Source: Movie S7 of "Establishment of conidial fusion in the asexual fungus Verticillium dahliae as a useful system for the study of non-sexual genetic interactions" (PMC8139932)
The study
The authors set up assays and live-cell imaging for cell-to-cell fusion between conidia (asexual spores) and germlings of this plant-pathogenic fungus. Such cells can be connected by thin bridges called conidial anastomosis tubes (CATs). The authors test growth conditions, inhibitors and gene mutants, and examine the contents of connected cells.

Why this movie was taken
It is part of the description of nuclei in self-pairings, in which both partners are the same strain. All cells are Ls.17 expressing histone H1-sGFP (green), which labels nuclei. The grey image shows cell outlines (probably transmitted light). Conidia were incubated in water, without added nutrients, and filmed on a widefield epifluorescence microscope. Single panel, 9 frames. The study acquired images every 5 or 10 min; the interval for this movie is not stated, and the frames shown have no clock or scale bar.

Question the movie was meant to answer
Where are the labelled nuclei in cells connected by a CAT, and do their position, number or appearance change over time?

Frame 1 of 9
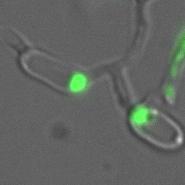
Two conidia of the same *Verticillium dahliae* strain appear to be joined by a conidial anastomosis tube, a thin bridge made when growing cell tips meet, dissolve their walls and merge membranes. In other fungi, such as *Neurospora*, such tips find each other by chemical signalling, and fusion lets cytoplasm, organelles and sometimes nuclei be shared; in starved spores in water, this may pool scarce resources. Histone H1-sGFP binds chromatin, so compact signal marks a nucleus. Because both partners carry the same label, the marker can reveal movement, division or loss of nuclei, but cannot by itself tell which parent a nucleus came from once they mix.

At this moment each conidium holds one compact, rounded nucleus, seated at the pole where the tube emerges, and the bridge contains none. The nuclei are therefore poised at the entrances, though one image cannot show whether they are moving. The bridge is branched, with a further arm leading away, and the left conidium bears another tube at its opposite pole, so these cells may belong to a larger network. Continuous outlines suggest fusion but do not prove an open pore. A neighbouring cell at the edge shows elongated, streaky H1-sGFP instead of a round nucleus, possibly histone dispersed in a degenerating or stressed cell.

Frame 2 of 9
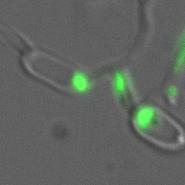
A third nucleus now sits inside the bridge, just short of the junction and within the arm leading to the right conidium, while each conidium keeps its own nucleus at its tube-bearing pole. Its narrow shape, drawn out along the tube, fits a deformable nucleus squeezing through a tight channel, pulled by microtubule motors or carried by cytoplasmic flow; the movie cannot separate these.

Its origin fell between frames, and two routes remain. In other self-fusions of this fungus, one cell's nucleus commonly divides and a daughter migrates through the bridge (PMC8385987), and the newcomer's place in the right conidium's arm would suit a daughter from that side. The resident nuclei give no support, however: the right nucleus looks larger rather than smaller, and the left only about a tenth smaller, so neither looks like half of a split. Alternatively, it came from an unseen cell through the side branch, which holds no detectable H1-sGFP now or in the previous frame. The faint haze between the new nucleus and the right conidium may be blur or unbound histone.

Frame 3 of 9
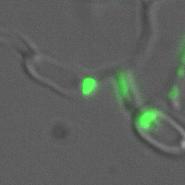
The left conidium's nucleus has shifted toward its partner. After allowing for the shared drift of the cells, it has moved about a third of its own width to the neck of the tube and become narrower and more angular, as expected of a nucleus pressed into a tight opening. It is also smaller than at the start, by roughly a fifth, which a squeeze, compaction of its chromatin or a focus change could each produce. It remains compact and bright; microtubule motors or cytoplasmic flow could be driving it.

The nucleus inside the bridge has not advanced relative to the tube walls in either direction. Its H1-sGFP signal is weaker at the peak and spread lengthwise, while its total falls only slightly, so the nucleus is more likely stretched or out of focus than losing histone. Bleaching alone is unlikely, because the left nucleus has not dimmed.

The right nucleus stays at its pole, slightly more oblong, with no sign of division. In the edge cell, the streaky signal now looks broken into separate patches, consistent with degeneration but only partly in view.

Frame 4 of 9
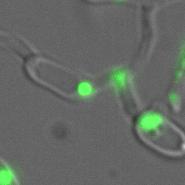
The left nucleus has backed away from the tube neck and rounded up, leaving only a small point facing the tube, but it has not regained its size: its bright area is now about a third smaller than in the first frame, while the right nucleus has not shrunk. Release from a squeeze explains the rounder shape; continued shrinkage fits compaction of the nucleus instead, although focus changes between frames add uncertainty. Microtubule forces or cytoplasmic flow could account for its movement out and back.

The bridge nucleus has moved away from the right conidium up to the junction, by about half a conidium's width, and its H1-sGFP signal has shortened and brightened, leaving the lower tube nearly clear. This favours reversible stretching over histone loss. The move could be onward travel from the right conidium's side or a retreat toward the side branch. The far end of that branch is now in view and appears to meet another cell with its own H1-sGFP signal, so a wider network is likely.

The right nucleus remains in its conidium, broader and slightly further from the pole, with no sign of division; bright signal and focus make its true size uncertain. The count in the pair and bridge is still three.

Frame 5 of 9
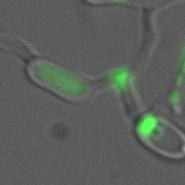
The left conidium has lost its compact nucleus within one frame interval, and diffuse H1-sGFP now fills most of the cell. The likeliest reading is nuclear breakdown: the histone has been released into a larger space, but its summed signal has not fallen, so it has spread rather than been destroyed. In *V. dahliae* fusions, nuclei being removed associate with Atg8-bearing autophagic organelles (PMC8385987), and in *Aspergillus oryzae* autophagy delivers whole nuclei to vacuoles (PMC3004950); a large vacuole is therefore a plausible destination here, though unmarked. Mitosis fits poorly, since histone should keep marking condensed chromosomes. Exit into the bridge alone would not explain the haze.

The cell outline stays intact, so this is not gross lysis. The haze fills mainly the part of the cell that the nucleus had not occupied and stops short of both tubes, suggesting a vacuole boundary or a plugged or restricted pore, though thin tubes could also hold too little signal to detect.

The loss is selective: the bridge nucleus holds its place at the junction with unchanged brightness, and the right nucleus stays compact, now lying obliquely near its pole. Two compact nuclei remain. The left nucleus had been shrinking beforehand, so that compaction may have been an early step of its breakdown.

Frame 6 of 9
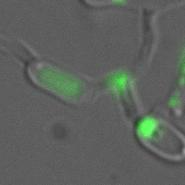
The left conidium has entered a slower phase: its compact nucleus went within one interval, but the released H1-sGFP persists with no measurable loss. No nucleus has re-formed there, which strengthens the case for breakdown over a brief defocus or mitosis. The haze has drawn in slightly from the cell ends, becoming about a tenth shorter and slightly brighter at its centre, leaving a wider clear zone inside an intact outline. Freely mixing cytoplasmic protein should reach the poles, so the histone probably lies within a membrane-bound compartment such as a vacuole. A small focus shift could exaggerate the gap, and no vacuolar marker is available to test this.

The bridge nucleus remains at the junction with its core as bright as before; its signal leans slightly toward the left conidium, but too little to call migration. The right nucleus has become rounder and stays bright at its pole. Breakdown therefore remains confined to one nucleus of the three, despite the apparent connection.

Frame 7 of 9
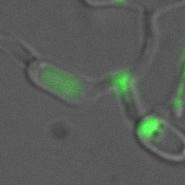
The connected cells are in a holding phase: one nucleus has broken down, and the other two persist without crossing. In the left conidium, H1-sGFP remains diffuse at about the same level, so the released histone is neither being cleared quickly nor gathered into a new nucleus. The clear zones at both ends persist, with a slightly sharper edge at the pole away from the bridge. Because this boundary survives a small change in focus, it adds support for histone held in a vacuole-like compartment, though without a membrane marker this remains a guess.

The bridge nucleus has lost its slight extension toward the left conidium and still sits at the junction, so that extension was probably fluctuation or blur. The right nucleus is oblong again but bright, with no sign of division or entry into the tube.

In the edge cell, the patches now appear as a narrow, continuous streak, so their earlier separation is weaker evidence of progressive degeneration than I suggested; cell movement or focus could explain it.

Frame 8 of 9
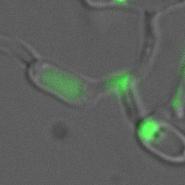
The bridge nucleus is deforming without travelling. Its bright core stays wedged at the junction and has become more angular, while fainter H1-sGFP again reaches into the arm toward the left conidium, further than two frames ago. Because this one-sided extension has returned, my dismissal of it as fluctuation or blur was too firm. Simple defocus should spread signal evenly, though part of the nucleus lying at another depth could look similar, and focus has shifted slightly. The nucleus is probably being tugged by microtubules or flow, or is fitting itself to the branching channel; some histone leakage also remains possible. It has not entered the emptied conidium.

That conidium's diffuse H1-sGFP persists with its clear end zones, so the released histone is still retained, with no sign of nuclear recovery. The right nucleus is rounder again but stays bright at its pole, which looks like its usual shape fluctuation rather than division.

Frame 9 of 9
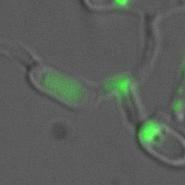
The network ends the movie with two compact nuclei and one broken down. The bridge nucleus keeps its bright core wedged at the junction, but its fainter H1-sGFP extension toward the left conidium has now lasted two frames and reaches slightly further. The core has not dimmed and the total signal has not fallen, so a one-sided stretch toward the emptied cell is more likely than decay, although escaped histone lying nearby or part of the nucleus out of focus would look similar. It has still not entered that conidium, where the haze stays smooth, with rounded edges and clear end zones and undiminished signal, as expected if a vacuole holds the histone.

The right nucleus, oblong again, remains bright at its pole. The edge cell's signal is patchy once more, so that pattern fluctuates.

In *Fusarium oxysporum*, the resident nucleus has been reported to be degraded hours after another nucleus enters its cell (PMC5937734). In *V. dahliae* self-fusions that order is also usual, but occasionally the resident is degraded first and the migrant arrives later (PMC8385987). The sequence here resembles the second, with a nucleus waiting in the bridge; without visible entry, neither completed migration nor a causal link is shown.

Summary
*Verticillium dahliae* conidia, apparently joined by a branched CAT, began with one compact H1-sGFP nucleus each, at the pole facing the bridge (frame 1). A third nucleus appeared by frame 2, in the arm leading to the right conidium; division of a resident nucleus or arrival through the side branch could each explain it. It moved to the junction by frame 4 and stayed there. The left nucleus shifted to the tube neck (frame 3) and backed off and rounded (frame 4), while its bright area fell by about a third over frames 1–4. By frame 5 diffuse H1-sGFP had replaced it, most likely because the nucleus broke down and its histone was released, perhaps into a vacuole. The haze drew in slightly, then persisted at an undiminished level to frame 9 with no nucleus re-forming, while the right nucleus stayed compact throughout. The bridge nucleus stretched toward the emptied conidium at the end (frames 8–9) without visibly entering it. No clock is shown. At the study's usual 5 or 10 min spacing, the eight intervals would span 40–80 min, with the loss occurring between about 15–20 or 30–40 min.

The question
The movie answers this partly. Position: resident nuclei lie at the bridge-facing poles (frame 1), and another occupies the bridge from frame 2, first in the right conidium's arm and then at the junction (frames 4–9). Number: compact nuclei in the pair and bridge go from two to three (frame 2), then back to two (frame 5). Appearance: the left nucleus shrinks, deforms and is replaced by diffuse histone (frames 1–5), while the bridge nucleus extends toward the emptied conidium (frames 8–9). The newcomer's origin, the pore's openness and the cause of the loss remain unresolved, because all nuclei share one label, arrival fell between frames and cells continue out of view.

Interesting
First, released histone stays in a smooth zone that stops short of the conidium's ends and fills mainly the space the nucleus had not occupied (frames 5–9). In the study's other self-fusion movie (S6), a similar haze spreads into a clear, sharply bounded part of the cell when one nucleus breaks down, which supports vacuolar storage after autophagy. I am fairly confident of breakdown, less so of the compartment. A vacuolar membrane dye, a nuclear-envelope marker and an autophagy mutant would test it.

Second, one nucleus was lost after another entered the bridge, while the right nucleus survived. *V. dahliae* normally keeps one nucleus per cell, and autophagy mutants more often keep extra nuclei after fusion (PMC8385987), so selective removal is plausible; here it would have begun before the second nucleus entered, an order reported as rare in self-fusions. The left cell may instead have been ageing or starved. Causation is weakly supported. Differently tagged partners, unfused controls and many timed pairs would separate these.

Third, the bridge nucleus stalls at the junction and then leans toward the emptied cell. It may be about to replace the lost nucleus, or be stuck in the branching channel. A further cell that appears joined to the side branch comes into view with its own H1-sGFP signal (frames 4–9), supporting a larger network and a possible source. The stall is clear; its cause and the source are uncertain. Photoconvertible histone, a wider field, longer filming and microtubule depolymerization would test them.

